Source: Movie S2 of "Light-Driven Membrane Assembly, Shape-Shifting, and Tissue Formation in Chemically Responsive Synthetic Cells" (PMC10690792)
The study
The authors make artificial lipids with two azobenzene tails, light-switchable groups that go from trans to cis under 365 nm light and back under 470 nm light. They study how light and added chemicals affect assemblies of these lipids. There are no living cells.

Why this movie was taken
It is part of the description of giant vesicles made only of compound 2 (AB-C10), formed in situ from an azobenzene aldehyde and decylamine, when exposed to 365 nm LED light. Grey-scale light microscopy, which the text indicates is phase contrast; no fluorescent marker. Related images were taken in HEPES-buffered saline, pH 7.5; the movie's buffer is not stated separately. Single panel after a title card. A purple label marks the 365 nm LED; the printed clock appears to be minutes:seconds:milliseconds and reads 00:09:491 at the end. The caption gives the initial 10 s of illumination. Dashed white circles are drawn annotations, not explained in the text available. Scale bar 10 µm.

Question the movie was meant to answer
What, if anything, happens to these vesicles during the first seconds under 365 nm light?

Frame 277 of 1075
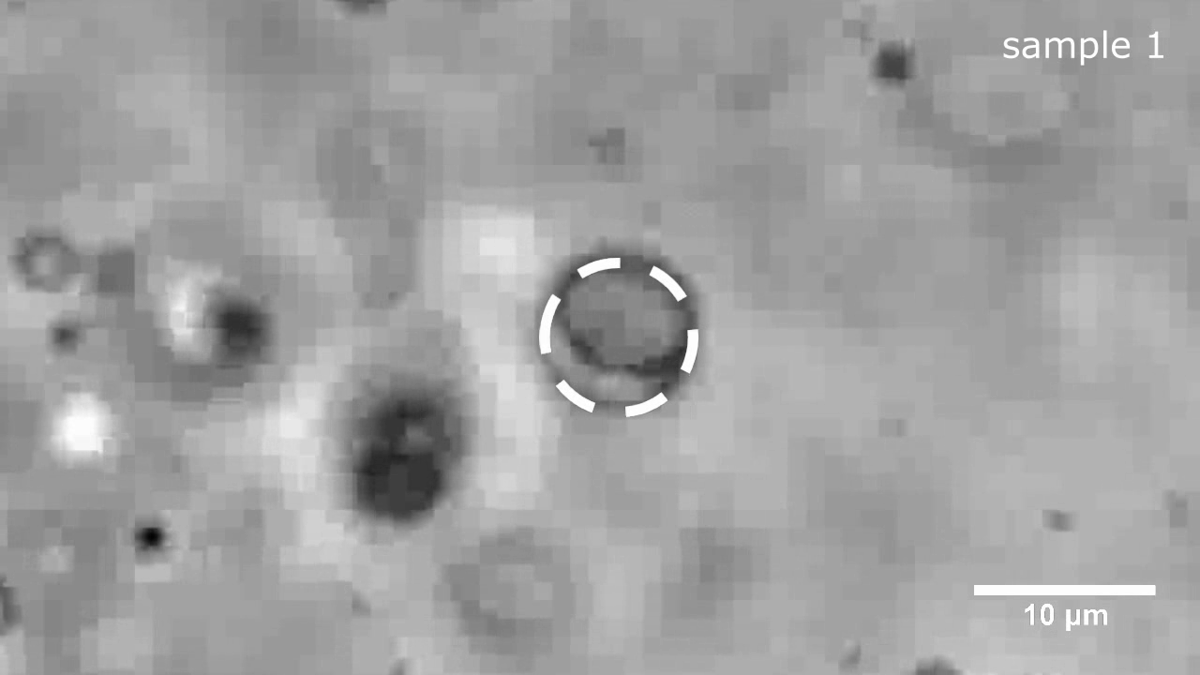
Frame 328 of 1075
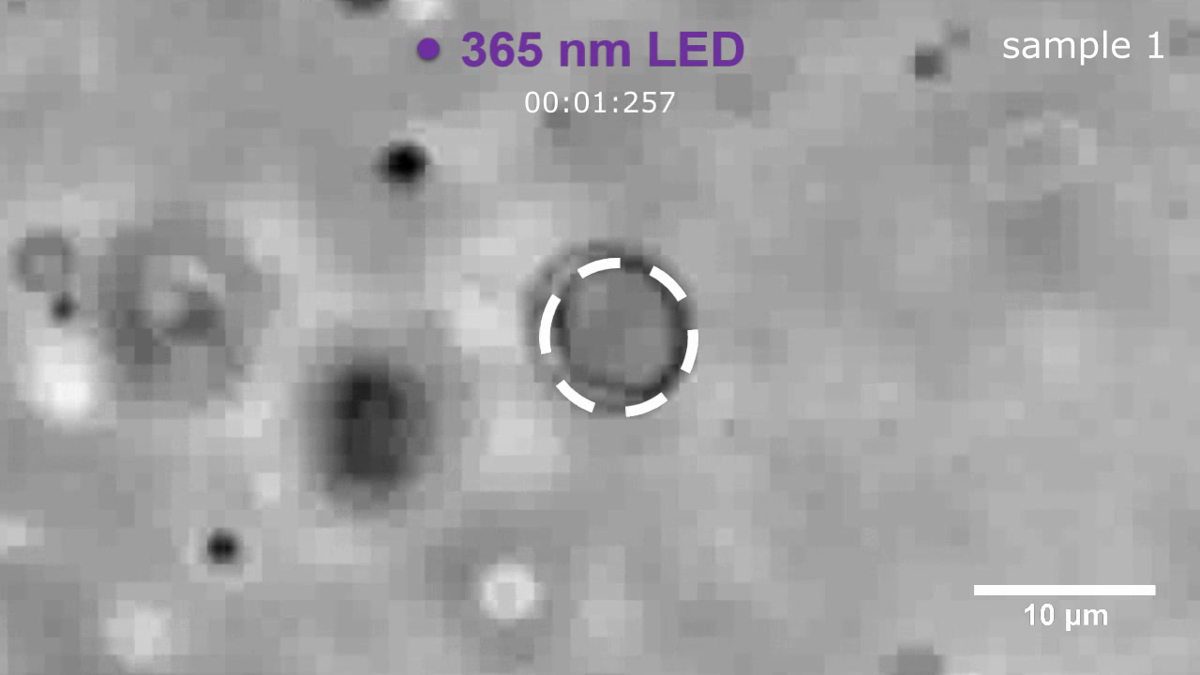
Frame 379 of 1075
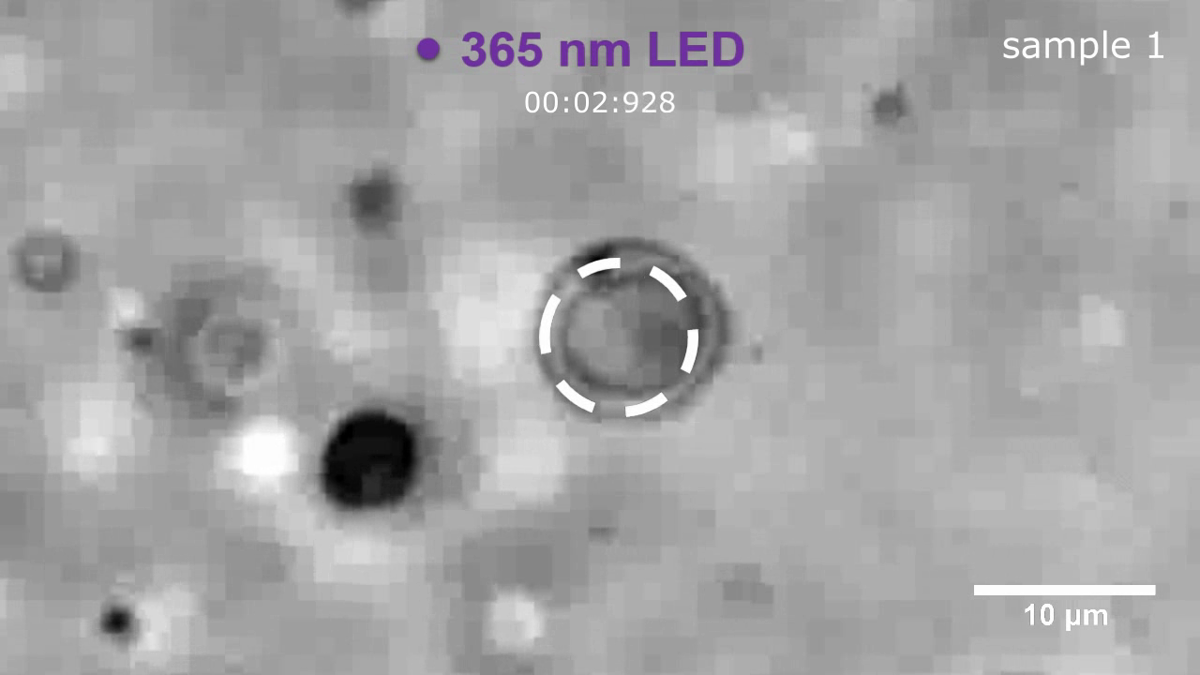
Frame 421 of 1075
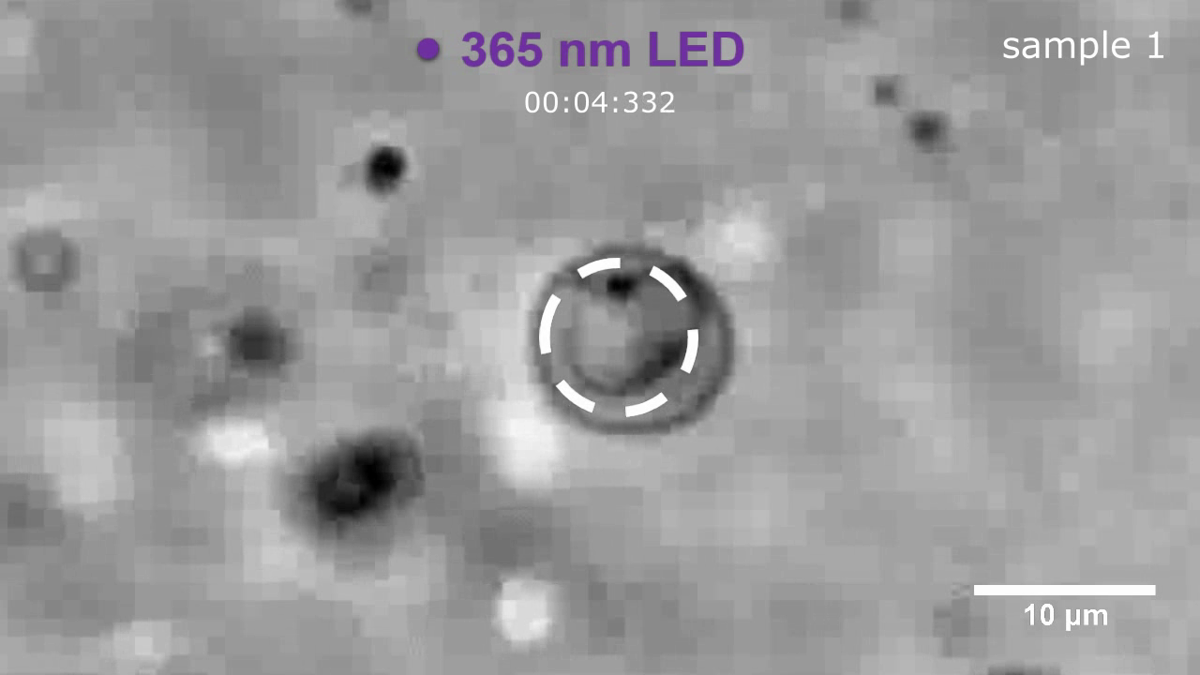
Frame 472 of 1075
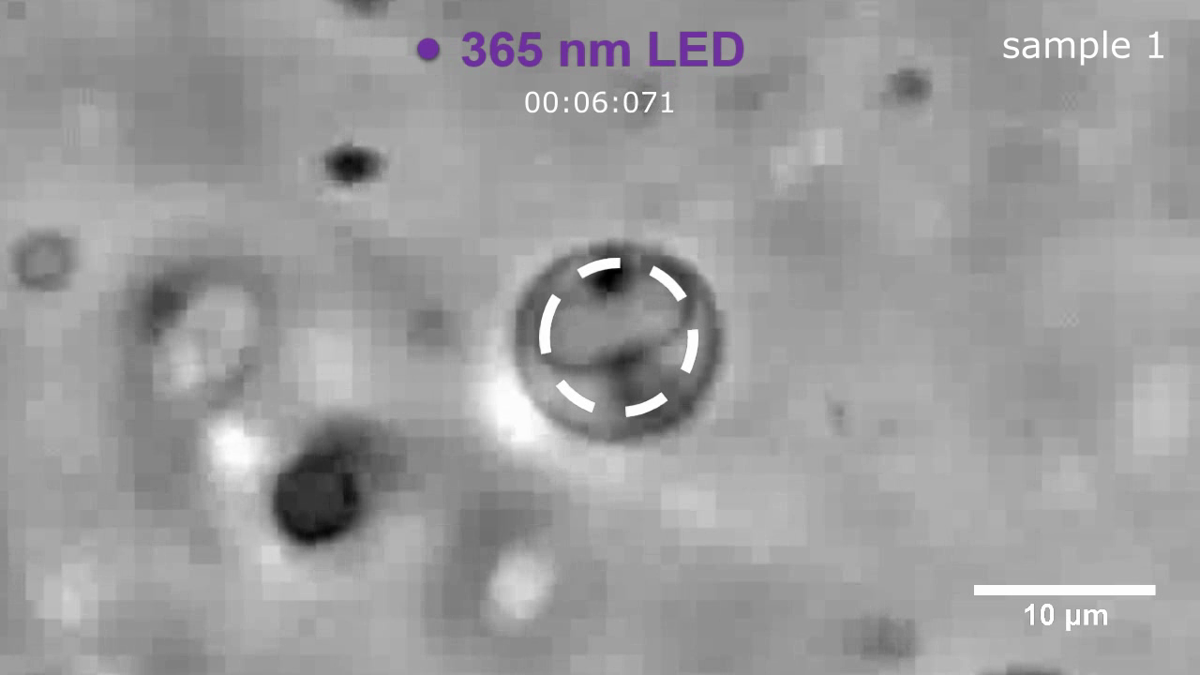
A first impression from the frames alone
Apparent swelling could be flattening at nearly constant volume, needing only a small area gain. The outlines widen from about 9 to 11.6, 6.2 to 8 and 6 to 7 µm. Read as spheres, the two largest changes mean 60-65% more area and a doubling of volume. If each vesicle instead became an oblate (flattened) body at its original volume, simple geometry gives the same widths with only about 9-12% more area for the two large responders and about 4% for the third. That is within the gain reported for another azobenzene membrane, and needs no water entry or recruited membrane. The oval phases of the upper sample 2 vesicle (frames 856 and 992-1047) show that it was not always a tense sphere. This weakens my summary's claim that packing alone is insufficient, because one projection cannot show height.

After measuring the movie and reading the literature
Light-"swollen" vesicles may partly be changing shape
Three light-responsive artificial vesicles look larger in the first seconds of ultraviolet light; none was seen from the side, but of 29 similar vesicles in a companion movie none became a clearly larger circle, which favours a change of shape over true swelling without proving it.

No view from the side exists, so flattening cannot be tested in the three vesicles this finding is about. What follows is indirect.

The widening is real in 3 of 3 circled vesicles. On the dark rim, sample 1 goes from 8.0 to 10.4 µm, the upper sample 2 vesicle from 5.45 to 7.15 and the lower from about 5 to 6.1, the last with an unsteady baseline. The upper vesicle passes through an oval before reaching its larger outline. Sample 1 holds an inner membrane or fold throughout, so it is not a simple sphere. The reader's arithmetic holds: spheres of the two largest changes would have roughly 60% more membrane and twice the volume, whereas flattened bodies of unchanged volume need 9-12% more membrane.

Movie S3, described as the same mixture and microscope settings, gives a population. Of 29 vesicles tracked from the dark, 0 became a round outline with over 26% more area in any time bin. As a group, long axis grew and short axis shrank from the first seconds; mean projected area rose 5% at 3-6 s, 10% at 6-9 s and 16% by 14-22 s. The same segmentation detects the widening in 2 of 3 Movie S2 vesicles. If these are rods lying in the image plane, median volume is unchanged and 3-5% extra area is enough. That step is inference: it assumes the shape, and individual volumes were not counted. Sizes return after blue light.

Several results go against flattening. Rods of constant volume never look like bigger circles, so S3 does not reproduce S2. A randomly oriented disc population is rejected. Three face-on discs by chance are unlikely. Single S3 vesicles reach 1.44-1.57 in projected area, overlapping the paper's values. The largest S3 vesicle does not fit a constant-volume rod; it may be flattened or may have lost volume. Light dose may differ between movies. True swelling stays a live rival.

The paper reports a 26-30% surface expansion before rods. Its areas match a sphere formula, by my inference, and its vesicles were picked before elongation was visible. The general caution is already printed for another azobenzene lipid: a round image may be a flattened vesicle. What remains new is a modest one: applying it here, with the authors' own Movie S3 as a check.

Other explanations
1) True swelling with volume gain, about 25%. For: near-round larger outlines in 3 of 3; the paper's own n=30 scatter; S3 single vesicles up to 1.57 projected area. Against: 0 of 29 round and enlarged in S3; size returns after 470 nm; no obvious osmotic drive (inference). Light dose at the sample may differ between movies because hand-held flashlights were used, so S3 does not exclude it in S2. 
2) Membrane supplied from stores, about 15% as main cause: inner membrane in sample 1, dark body touching upper sample 2 vesicle. Against: no such store is visible in the lower vesicle. It would also need volume gain or flattening. 
3) Focus, compression or rim artefact, about 5%. Against: rim and edge traces agree and the change follows the light label; weakest for the lower vesicle. 
4) Confinement under a coverslip (2 µL; gap not stated): a modifier that could hold rods or discs in plane; fixed height with fixed volume would not widen the outline. Untested.
Interior grey level does not separate these (inference).

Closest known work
Nearest: PMC10625111 (opened in passages). Azo-PC giant vesicles increase in apparent size under 365 nm light; the authors say area change cannot be assessed from images because a vesicle that looks spherical in projection can be flattened by gravity into an oblate. They used electrodeformation and found area gains up to about 20-25%. The general idea of this finding is therefore already printed. Left as new: applying it to the AB-C10 data, and the Movie S3 count (0 of 29 round and enlarged). PMC6096984 (opened in passages): F-azo vesicles become prolate then bud, 4-5% area gain. PMC9780837 (opened in passages): azobenzene amphiphile in POPC, shape changes and pores. PMC9536078: abstract only, not opened.

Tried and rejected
Interior contrast as height gauge: rejected, models predict similar change and values jump. Rim depth as curvature test: inconsistent, falling in the lower vesicle, flat in the upper, slightly lower in sample 1. Sample 1 trace before frame 169 failed. First S3 run gave no output. A check mislabelled early windows because LED on is near frame 133.5; early timing now comes only from a check. A check crashed after the sample 1 control; rerun in a check. Random oblate population for S3: rejected. Not run: per-vesicle volume counts, height, other light doses.

